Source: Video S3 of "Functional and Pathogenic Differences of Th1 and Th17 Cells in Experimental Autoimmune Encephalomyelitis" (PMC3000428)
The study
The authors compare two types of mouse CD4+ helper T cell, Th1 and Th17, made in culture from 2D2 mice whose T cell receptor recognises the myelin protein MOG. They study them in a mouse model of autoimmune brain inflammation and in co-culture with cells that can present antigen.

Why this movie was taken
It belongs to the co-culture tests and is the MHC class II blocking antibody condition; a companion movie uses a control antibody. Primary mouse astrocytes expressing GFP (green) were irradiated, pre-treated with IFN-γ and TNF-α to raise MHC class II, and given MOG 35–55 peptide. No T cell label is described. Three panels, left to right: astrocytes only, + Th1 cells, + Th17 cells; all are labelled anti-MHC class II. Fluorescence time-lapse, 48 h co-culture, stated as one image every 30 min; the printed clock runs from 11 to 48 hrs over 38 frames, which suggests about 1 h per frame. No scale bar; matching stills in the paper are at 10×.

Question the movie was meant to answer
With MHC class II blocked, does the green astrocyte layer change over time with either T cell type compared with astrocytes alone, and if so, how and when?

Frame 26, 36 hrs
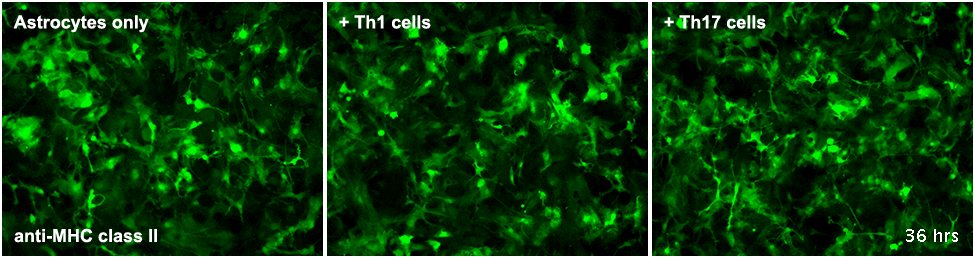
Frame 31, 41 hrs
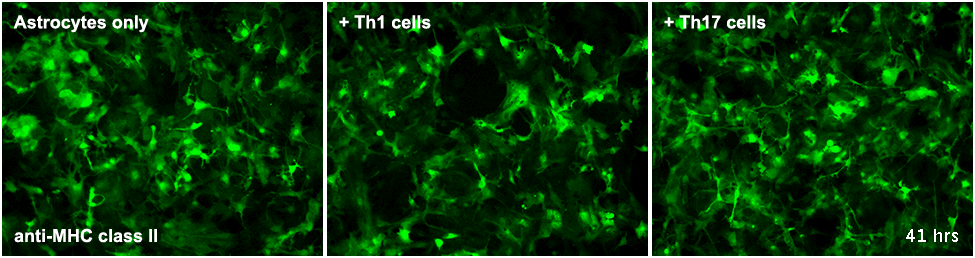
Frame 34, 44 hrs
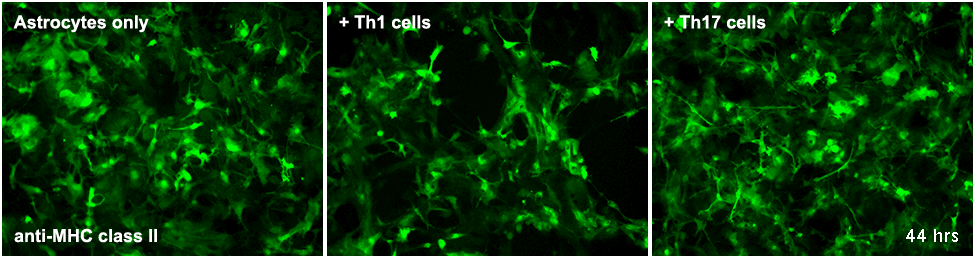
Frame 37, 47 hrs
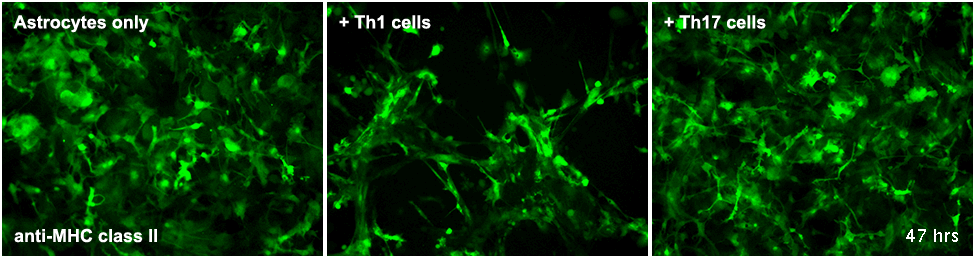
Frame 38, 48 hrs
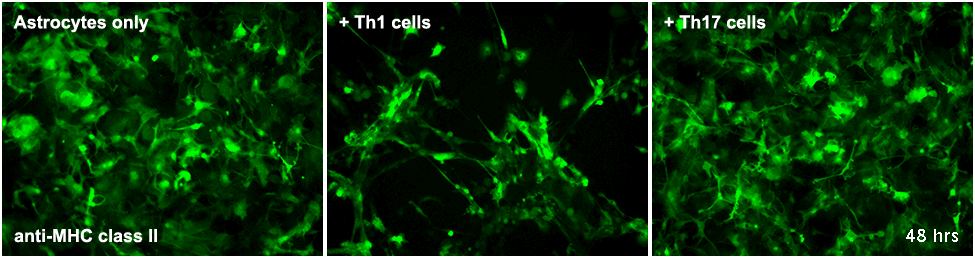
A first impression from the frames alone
Th1 cells still open the astrocyte layer late under class II antibody, while Th17 cells do not. Frames: all three layers are continuous to 36 h. The Th1 layer opens between 37 and 39 h and about half its field is bare by 48 h; the other two cultures stay covered. My notes record that the control-antibody Th1 layer opens about four to five hours earlier and loses more. Knowledge: 2D2 recognition of MOG peptide needs class II. Inference: either blockade is incomplete or wanes, or a class II-independent Th1 effect remains once the T cells are active. Several Th1 cells could also have been primed before the antibody acted. A delay in one field could be chance.

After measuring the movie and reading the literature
Th1 cells strip astrocytes despite class II block
In one filmed culture, even with an antibody against the molecule the T cells should recognise, Th1 cells, but not Th17 cells, opened a layer of mouse astrocytes after about 38 hours, a little later than in its one matched control, and the paper itself already plots and reports this.

The question was whether blocking MHC class II spares astrocytes from MOG-specific T cells. In Video S3 it does not fully spare them from Th1 cells. In the single blocked Th1 field the layer stays whole to 37 h, shows a small hole at 38 h and a large round one at 39 h, and is 34-50% bare by 48 h depending on the cut. All four quadrants open. Astrocytes alone and the Th17 culture, one field each, stay covered on the same clock, which rules out bleaching or focus.

With isotype antibody (Video S2) Th1 opening begins at about 34 h and ends at 62% excess bare area against 40%. So the delay is about 5 h at onset and 7 h at the 10% and 30% marks, in one matched pair. Against it, unblocked Th1 cultures in Videos S4 and S5 reach 10% at 25 and 22 h, so runs differ by up to 14 h. The isotype Th17 field also thins somewhat by 48 h.

The cause was not tested. Incomplete blockade and a class II-independent effect of active Th1 cells both remain open. The same antibody and dose kept a fibroblast layer with far more class II from opening (Video S8, 0.5% bare at the end, against 45% in S7), which argues against simple shortage of antibody; but those cells multiply, and the paper's own curve for them still falls to about 0.45. IFN-gamma was only about halved in both systems, so T cell activity was never fully shut off. As the T cells were added freshly activated and supernatant alone did nothing, I slightly favour residual contact-dependent attack by already armed Th1 cells. This is inference.

The finding is in the source paper. Its text says class II blocking 'only moderately suppressed' Th1 cytotoxicity and suggests modest class II or highly activated T cells. Fig 6C plots the later, smaller fall and the spared Th17 culture. Two tensions remain: the Th1-Th17 difference under antibody is marked not significant, and the Discussion says class II and IFN-gamma antibodies substantially blocked killing, while the anti-IFN-gamma layer in Video S5 opens. Class II-independent contact between CD4 cells and glia is known elsewhere.

I also asked whether the sheet tears rather than dies. It looked so by eye at 42-43 h, but the rim did not gain the lost signal in any of 8 intervals, and the first hole showed no clear recoil. Loss by death or by cells floating off cannot be separated without a death dye.

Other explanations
1. Incomplete or waning blockade (about 35-40%; can act together with the first). For: residual IFN-gamma, late onset, delay rather than prevention. Against: same dose kept the high-class-II FT7.1 layer covered in S8. Waning cannot be told from slow residual attack without a top-up.
2. The delay is field or batch chance (about 35%, for the delay only). For: unblocked Th1 cultures reach 10% bare at 22 h (S5), 25 h (S4) and 36 h (S2), a spread twice the 7 h delay; starting cover differs between S2 and S3. Against: S2 and S3 share clock and conditions; Fig 6C, labelled representative of at least 3 experiments, shows the same later fall, though likely from the same cultures.
3. Antigen shown by contaminating microglia (about 10%). No direct evidence; anti-class II should block that too.
4. Bleaching, focus, drift (below 2%): companion panels level.

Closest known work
Nearest, opened: PMC3000428 (source): same movie, same result, same two causes offered. Nothing is left as new in the finding itself; only the hour-level times and the 14 h spread between control runs are added here.
PMC4868677 (opened): activated CD4 cells interact with astrocytes by contact without class II (class II-null astrocytes); outcome is CD39/CD73 induction, not layer loss.
PMC9035748 (opened): human Th17-polarized cells kill oligodendrocytes with little or no class II by contact, partly via granzyme B; different target and subset. Its reference list names Stopnicki et al., Glia 2019, CD4 cells causing GFAP fragmentation in astrocytes in an MHCII-independent manner; title only, not opened.
PMC5644084 (opened): Th1 and Th17 supernatants on astrocytes; gene expression, no contact killing.
PMC8100528 (opened): CD8 cells on human astrocytes, 2 h, no astrocyte death.
PMC3995058, PMC10307640, PMC5143974, PMC13469578: search abstracts only.

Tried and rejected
Bleaching, focus, drift and repeated frames as causes. Single-threshold artefact: timing holds across cuts of 10-20. Shortage of antibody alone: weakened, not excluded, by S8. Soluble factor: S4 supernatant panel stays closed. Recoil of the sheet into its rim: not supported in 0 of 8 intervals; display levels may be compressed, so this budget is approximate. Plot axes in a check are wrong by 6 h for S4/S5 and 10 h for S7/S8; a check uses correct clocks. Video S6 was not opened (limit of 5).

